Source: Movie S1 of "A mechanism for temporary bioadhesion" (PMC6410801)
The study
The authors use the marine flatworm Macrostomum lignano, which can attach to and release from surfaces repeatedly within a minute, to study temporary adhesion. Its tail plate carries many adhesive organs, each made of an adhesive gland cell, a releasing gland cell and a modified epidermal cell called an anchor cell. They study the molecules involved and test how treatments and surfaces affect attachment and release.

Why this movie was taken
It records the behaviour of a control, untreated animal as a reference for the rest of the work. A live adult is filmed in a squeezing preparation (gently flattened), with a detailed view of the tail plate and its adhesive papillae. It is a single view of a live animal in transmitted light, with no fluorescent marker or colour code described; the file opens with a text card. Frame interval, playback speed and scale are not stated, and no clock or scale bar is visible in the frames supplied. Many frames in the file are duplicates.

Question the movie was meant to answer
How do the tail plate and its adhesive papillae behave in relation to the substrate in a normal live animal?

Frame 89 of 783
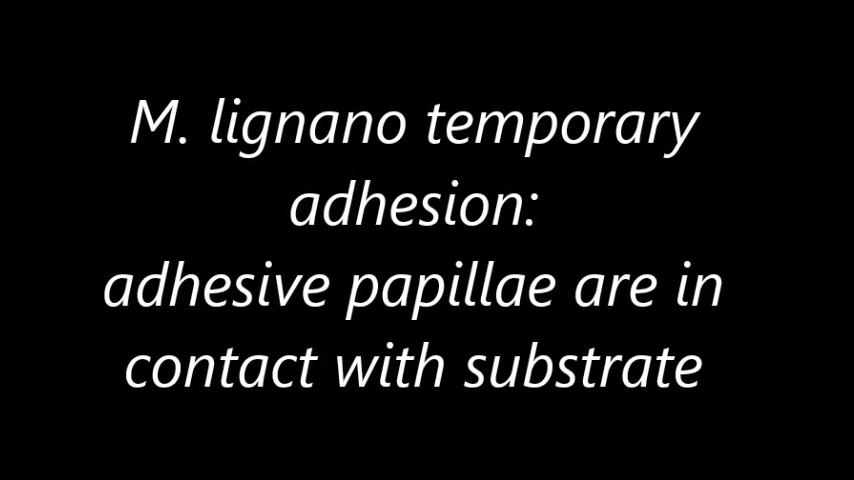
The tail plate of *Macrostomum lignano* works as a reversible foot. In other work, roughly 130 adhesive organs have been counted along its ventral rim in a horseshoe-shaped arc. In each organ, the necks of an adhesive and a releasing gland cell pass through an anchor cell, whose stiffened microvilli surround the gland openings and form the papilla that meets the surface. The adhesive gland secretes two large proteins: the study's model has Mlig-ap2 binding the substrate, while Mlig-ap1 links it to the sugar-rich coat of the anchor cell. The releasing gland is thought to discharge a negatively charged molecule that competes for Mlig-ap1, so the worm detaches and leaves its glue behind as a footprint. Muscle and nerve presumably set when the plate is pressed down, loaded and withdrawn.

This untreated animal provides the baseline: how normal papillae meet, hold and leave a surface, with gentle flattening bringing them into view. Transmitted light can show papilla shape and tissue strain, but not the secreted proteins.

No tissue is visible yet. The opening card says the papillae are in contact with the substrate, which is the authors' statement; whether they are bearing load or about to release remains to be seen.

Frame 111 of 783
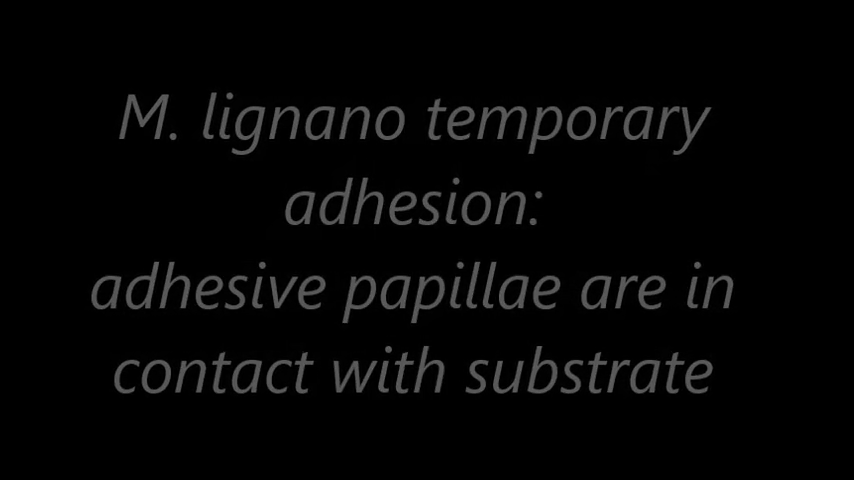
The worm has still not come into view: only the title card fades over this interval, so the tail plate's behaviour, and whether its papillae are holding or letting go, remains untested.

When the animal appears, contact alone will not prove adhesion, because a gently flattened tail could rest against the glass without glue. The stronger sign would be papillae that stay fixed to one spot while the tissue behind them moves or stretches, since that would mean the anchor cells are carrying load from the body to the surface. Release would probably show as papillae coming free and the strained tissue recoiling. Even then, transmitted light could not tell whether releasing-gland secretion or muscle pull alone broke the bond.

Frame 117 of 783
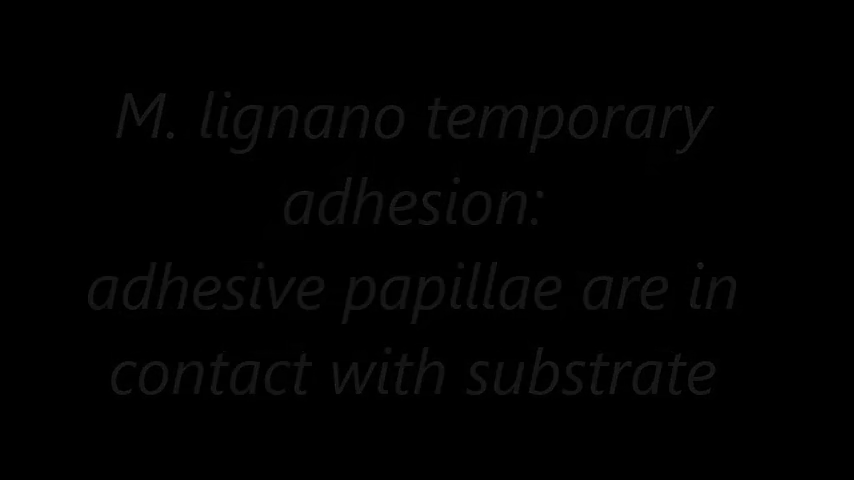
The tail plate still cannot be seen: only the last of the title card fades over this interval, so the frames add no evidence about whether the papillae are gripping, loaded or releasing. The card's claim of contact remains the authors' statement.

If the worm is already attached when it appears, the movie will have missed the first step, in which the adhesive glands discharge through their anchor cells onto the surface. What could then be judged is how the finished bonds behave: whether neighbouring papillae hold and let go together or one by one. Because each organ has its own pair of glands, staggered release would suggest that individual bonds can fail or be released separately, while a simultaneous release would point more toward a shared trigger, probably nervous or muscular, though one strong pull could look the same.

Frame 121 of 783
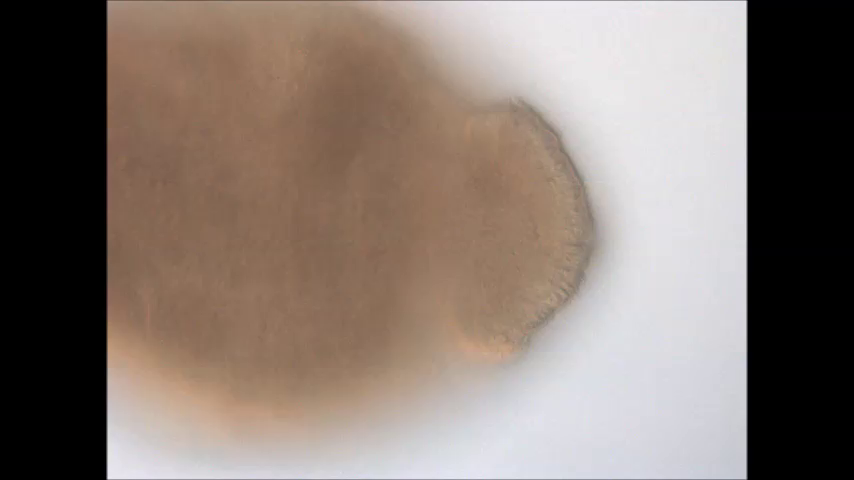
The worm has its tail plate spread like a fan, with the rear rim laid out in a broad arc where the adhesive papillae are expected. Fine radial ridges and a finely scalloped edge run along that rim. They are probably papillae and the anchor-cell regions carrying them, although single gland necks cannot be made out. The row offers many possible attachment points, but in other work only a few organs were used in any one attachment (PMC4016567), so which of these papillae would take a pull cannot be told yet.

The rim is sharp while the thicker trunk ahead of it is blurred, so the two lie at different depths. That fits a plate pressed to the glass with the body held off it, and agrees with the card's claim of contact, but focus alone does not prove a glued bond. The animal is already in this posture when it first appears, so the movie has missed how the plate was placed. One view also cannot show whether the papillae carry load.

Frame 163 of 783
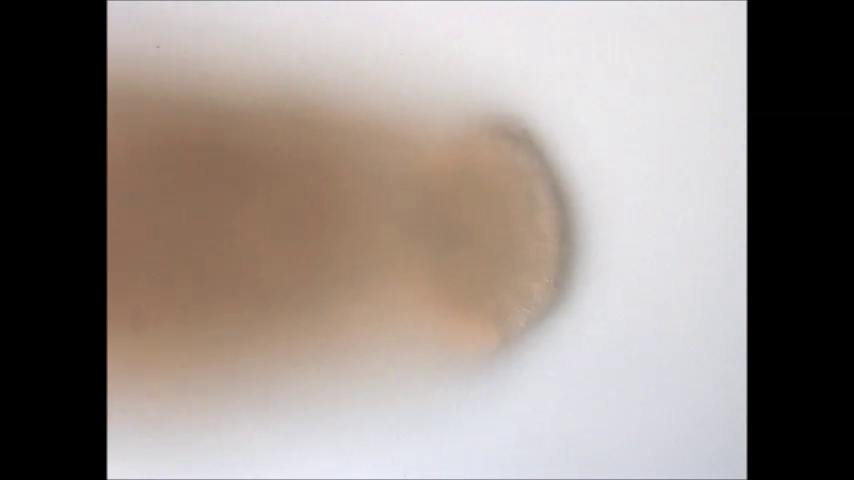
The worm changes from a bunched, broad trunk to a longer, narrower one, while its tail plate stays spread. The trunk alters little at first, then slims quickly late in the interval, probably as longitudinal muscles relax and circular muscles squeeze the body out. The rear rim hardly moves before this, then shifts slightly headward as the trunk narrows. A speck beside the animal stays put during that shift, so the field did not move and the rim itself was drawn headward, though softening focus makes the distance uncertain. A plate that moves so much less than the body ahead of it is what anchored papillae would produce, with the tissue giving a little under the pull. Limited slip or partial release remains possible.

The plate narrows only slightly and no papilla is seen to come free or recoil, so this is not yet evidence of detachment. The scalloped rim looks smoother because the plate and trunk both go further out of focus; papilla retraction cannot be inferred, and lifting of the plate cannot be separated from refocusing.

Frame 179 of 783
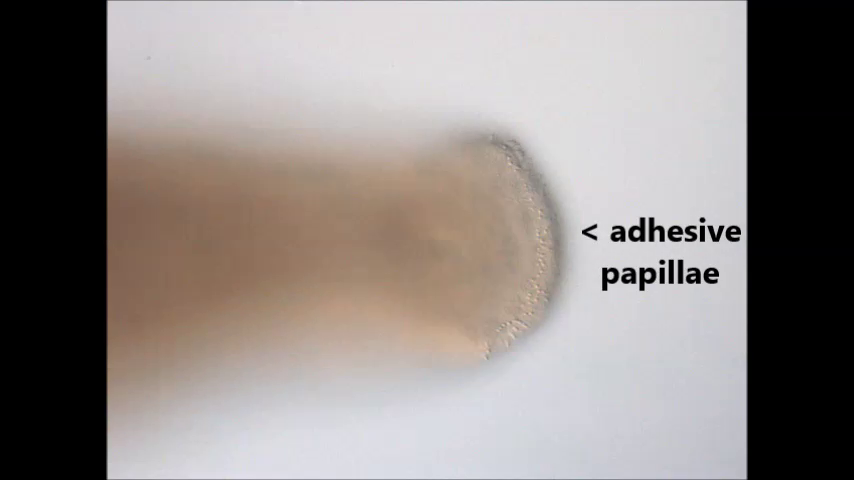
The worm keeps its tail plate in place while the trunk swings sideways and the body just ahead of the plate first pinches in, then straightens, probably through uneven contraction of the body-wall muscles. The plate shifts slightly, and a speck beside the animal shifts by almost the same amount in the same direction, so the field moved and the plate held its spot. This does not explain the earlier headward shift, during which the speck stayed still; tissue giving way or limited slip remains likelier there.

The label confirms the position of the adhesive papillae, which sharpen into a crowded, curved band of tiny bumps just inside the rear margin. They emerge gradually as focus improves, so they were not retracted earlier, nor are they seen being extended now. Each papilla probably marks an anchor cell's raised tip. The band stays continuous, with no detachment or recoil, consistent with attachment, though flattening alone could also restrain the plate, and a continuous band does not show how many of its papillae are actually glued.

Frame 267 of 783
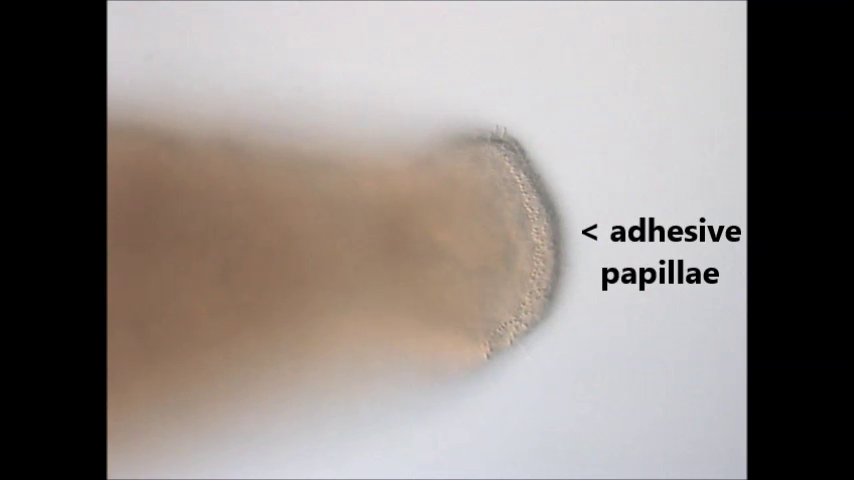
The worm lengthens and then shortens its trunk while the tail plate holds its place, so the body is working against a fixed rear end. The trunk slims and swings sideways, then thickens quickly late in the interval, probably as longitudinal muscles contract after circular muscles had squeezed it longer. A faint dark spot inside the trunk drifts headward as it slims and comes back tailward as it thickens. If it is one piece of tissue, the trunk really stretched and shortened rather than merely changing outline.

The papilla band stays continuous and returns no recoil through this cycle, though flattening could still help. Only one lateral part of the rim straightens and shifts slightly inward, probably uneven strain passing into the plate. At the corner beside it, two short, stout rods now stand out from the margin. They are probably adhesive papillae seen from the side: in other work, organs in use are stretched slightly above the epidermis and only a few serve any one attachment (PMC4016567). At the opposite corner a longer, much thinner hair projects; long sensory cilia are known at the caudal tip (PMC2717932), so it is probably one of those.

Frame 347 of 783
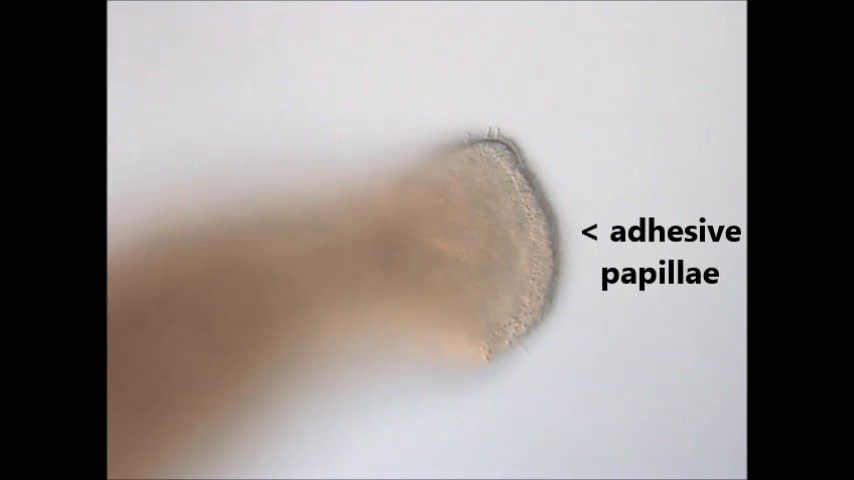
The worm runs another cycle of shortening and lengthening against its fixed tail plate. The trunk first bulges almost to the plate, its dark internal patch coming tailward, probably as longitudinal muscles contract. It then slims quickly and swings to one side, leaving a narrow bent waist ahead of the plate, which points to circular muscles and one-sided contraction.

The plate answers unevenly. As the trunk bulges and starts to slim, the rear rim and one lateral corner bow tailward, while the corner bearing the two rods moves only about a third as far, and they return almost to their former places by the end. Movement of the whole field would shift both corners alike, so this looks like reversible strain around a better-held corner. The pair of rods keeps its spacing through the push and the sideways bend, as expected if these papillae are stuck to the glass and their anchor cells pass the load to the plate. The papilla band also stays continuous, but because parts of it move with the rim, many of its papillae may be unattached. No release is seen, and flattening may still contribute to the hold.

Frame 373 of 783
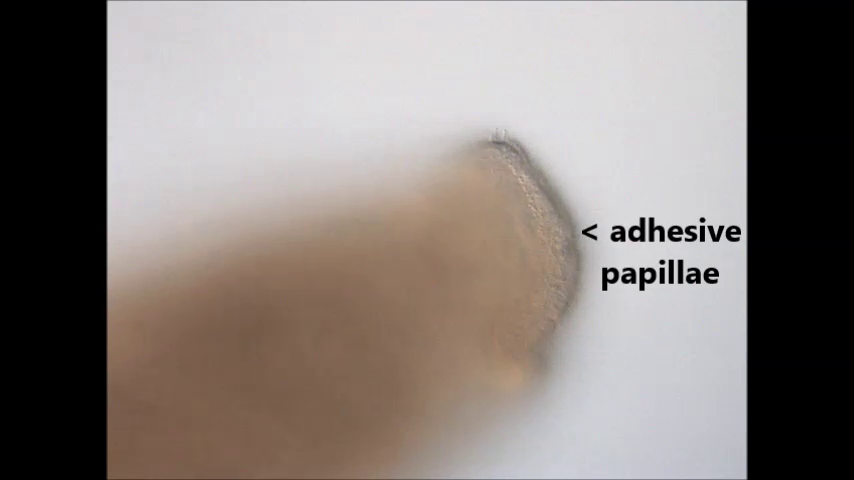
The worm shortens against its tail plate again, and this time one lateral corner is pushed out of shape. The trunk swells quickly early in the interval and fills in the waist, probably as longitudinal muscles contract. That corner's papillae blur almost at once and the corner moves tailward, while the papillae along the rest of the band stay sharper. A general refocus would not select one corner, so it has probably tilted or lifted off the glass, although the swollen trunk may partly obscure it.

The rear rim then bulges tailward, fastest at the end, and a notch forms beside the blurred corner. The opposite corner, with its pair of rods, hardly moves until late, and then only about a third as far, so the plate seems to pivot about these better-held papillae. This could be local peeling or reversible deformation under a push. No papilla is seen snapping free, so neither a releasing-gland role nor full detachment can be inferred.

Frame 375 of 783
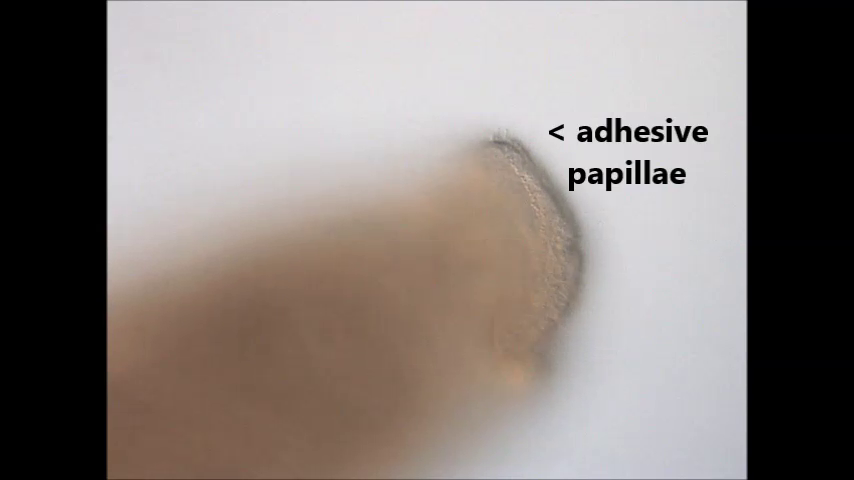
The worm keeps most of its papilla band in place for this brief moment, while the rear margin bulges very slightly farther tailward. The row of bumps between the better-held corner and the rear rim stays nearly fixed, so the small bulge probably reflects soft tissue outside the papillae giving way as the trunk continues to press on the plate. The movement is slight, and a small tilt of the rim could look the same.

The label now points to the better-held corner, level with the two short rods projecting from its margin. The authors therefore appear to mark these rods as adhesive papillae in contact, seen from the side, whereas the bumps along the rest of the band are papillae seen end-on. Drawn-out papillae at the corner that moves least fit a few attached organs holding the plate, as reported in other work (PMC4016567). The opposite corner remains blurred and notched, without visible recovery or further peeling, so uneven hold persists but full release has not begun visibly.

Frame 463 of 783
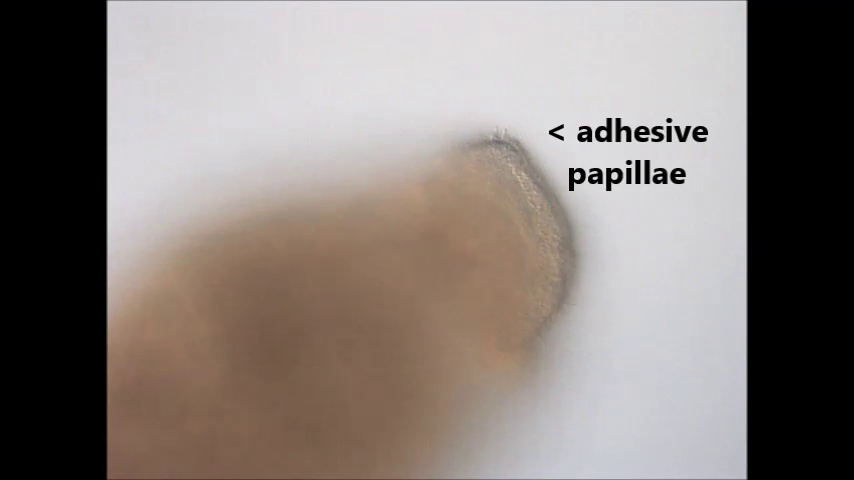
The worm runs another stretch-and-shorten cycle, and the corner that was pushed out of shape recovers. The trunk stays swollen at first and a curved crease forms at that corner. It then slims quickly to a bent waist, probably as longitudinal muscles relax and circular muscles squeeze. As it slims, the crease and notch smooth out, the blurred corner sharpens, and an unbroken papilla band runs round to it again, with a fine hair beside it, probably a sensory cilium. The rear rim's bulge also subsides headward. When the trunk thickens again, the corner blurs and is pushed tailward once more, but the rear rim bulges less than before.

That repeat makes reversible tilt or bending under the swollen trunk, with the trunk partly hiding the corner, likelier than lasting bond failure. Brief detachment and reattachment remain possible, since this species can do both quickly. On the better-held side, the outer edge is drawn toward the bend and a row of further short rods appears ahead of the pair, probably more papillae turned edge-on. The bumps along that arm slide back and forth with the rim, while the pair of rods keeps its spacing and stays close to its place. The plate as a whole has not released.

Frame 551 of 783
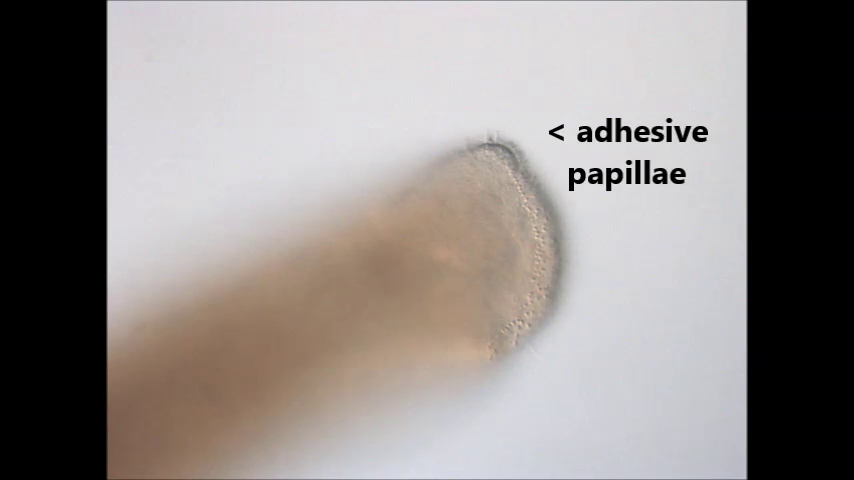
The worm slims and straightens its trunk, and the corner of the tail plate that was blurred comes back with its papillae in place. The trunk stays swollen briefly, then thins quickly to a bent waist, probably as longitudinal muscles relax and circular muscles squeeze. After that it changes more slowly, until the bend is gone and a narrow trunk runs straight into the plate.

The rear rim moves headward mostly during the fast slimming. The better-held corner follows by less, so it is not perfectly fixed; tissue give or slight field drift could explain that. At the recovered corner, the papillae now separate into staggered bumps, probably individual anchor-cell tips, and the body margin draws in from the last of them while the waist is bent. That shape suggests the outermost papillae take the strain first. This second recovery further favours reversible tilt or hiding by the trunk over peeling, though quick re-gluing remains possible. No papilla is seen letting go.

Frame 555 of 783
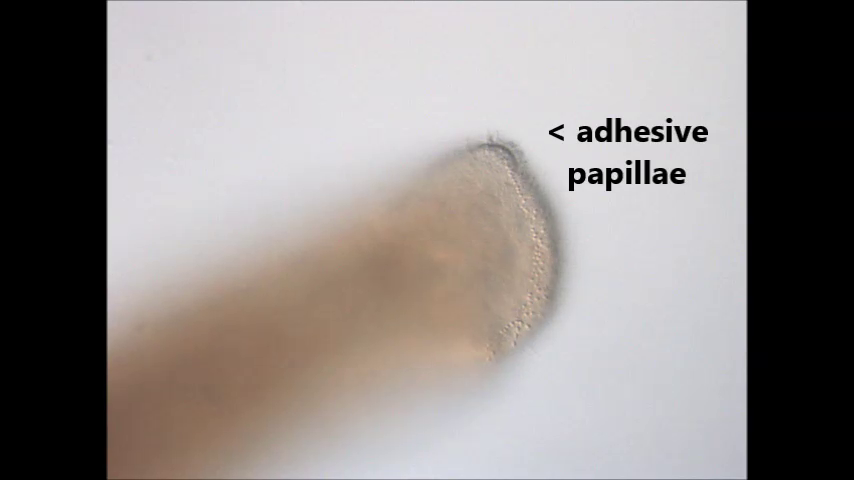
The worm keeps its hold while the trunk makes a small further adjustment, thinning or leaning slightly away from the better-held side. Only the trunk margin on that side moves clearly, probably through a slight change in body-wall muscle tone, and the motion fades before it reaches the plate.

The papillae keep their positions and spacing along the whole band. At the recovered corner, a small arch of bumps and the outermost papilla beyond it hold the same arrangement, so this corner stays settled now that the trunk no longer swells over it. The unchanged pattern suggests that neighbouring anchor cells are neither sliding past one another nor letting go singly. The interval is brief and the pull probably small, so it supports continued contact but tests the strength of the bonds very little.

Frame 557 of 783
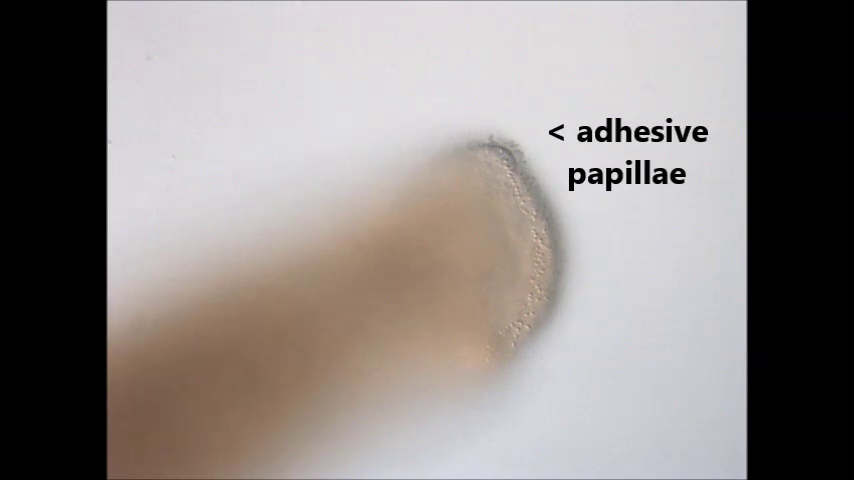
The worm shows little biological change over this very brief interval beyond, at most, a slight swing of the trunk away from the better-held side. The trunk, the front of the plate and the paired rods lose definition while specks beside the animal sharpen, so the focal plane moved; this cannot be read as the body lifting or thickening.

The rear papillae stay almost as sharp as before and keep their positions along the rim and around the better-held corner. They therefore lie near the depth of those specks, which are probably on the glass, as expected of papilla tips close to the substrate. At the opposite corner, the arch of bumps breaks up a little and the outermost papillae fade, which the same focus change can explain. Nothing shows papillae separating there, and no recoil or general release follows.

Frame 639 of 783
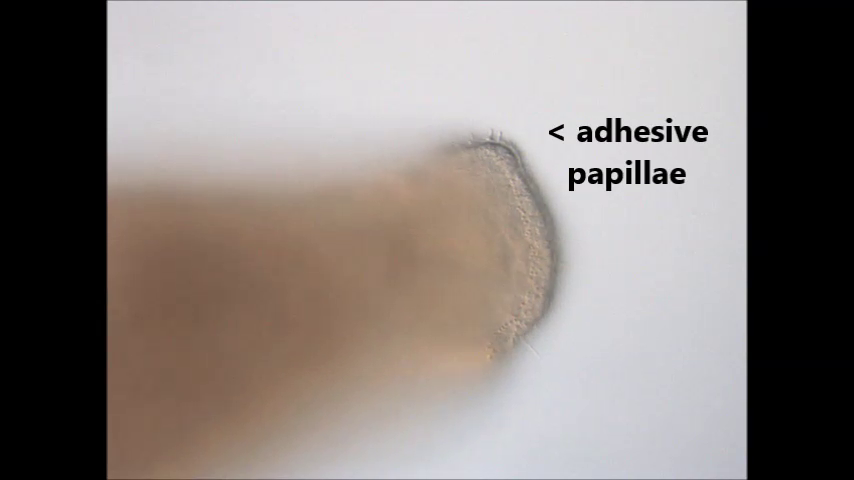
The worm shortens and thickens its trunk, eases off slightly, then swings quickly toward the better-held side late in the interval, swelling again. The dark tissue inside the trunk moves tailward, partly withdraws and returns with the final swell, probably reflecting two bouts of longitudinal-muscle contraction, the second stronger on that side.

The paired rods at the better-held corner stay in place through this reversal of bend, and the rest of the plate shifts only a little more, as expected if papillae at that corner resist pulls from different directions, though flattening may help. The opposite corner keeps its outermost papillae in place, so their earlier fading was focus or tilt rather than separation. It also stays visible as the trunk thickens, suggesting that swelling alone does not disturb this corner; where the trunk presses probably matters.

Rear papillae look less distinct while the margin and rods sharpen, a shift in depth that cannot be read as papilla retraction. No recoil or release appears.

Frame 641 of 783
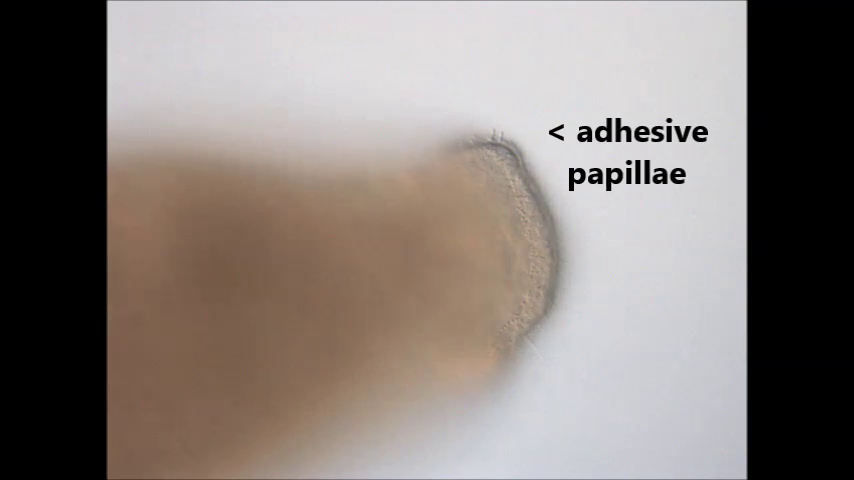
The worm carries its contraction further, shortening and thickening the trunk within a very brief interval. The trunk widens mostly toward the better-held side, and its dark internal tissue shifts tailward and toward that side, probably because longitudinal muscles there are contracting harder and pushing the body contents back against the tail plate.

The plate takes this push with little movement. The rear rim and the paired rods at the better-held corner, probably attached papillae seen from the side, move only slightly, far less than the trunk tissue, and the papilla band remains continuous along the rear. That fits anchor cells still holding, though flattening could help.

At the opposite corner, the outermost papillae fade as blurred tissue advances tailward over them. This weakens my last note's suggestion that swelling alone leaves that corner undisturbed: a stronger swell may be enough to cover or tilt it. The corner shows no recoil, so hiding or tilt remains likelier than bond release.

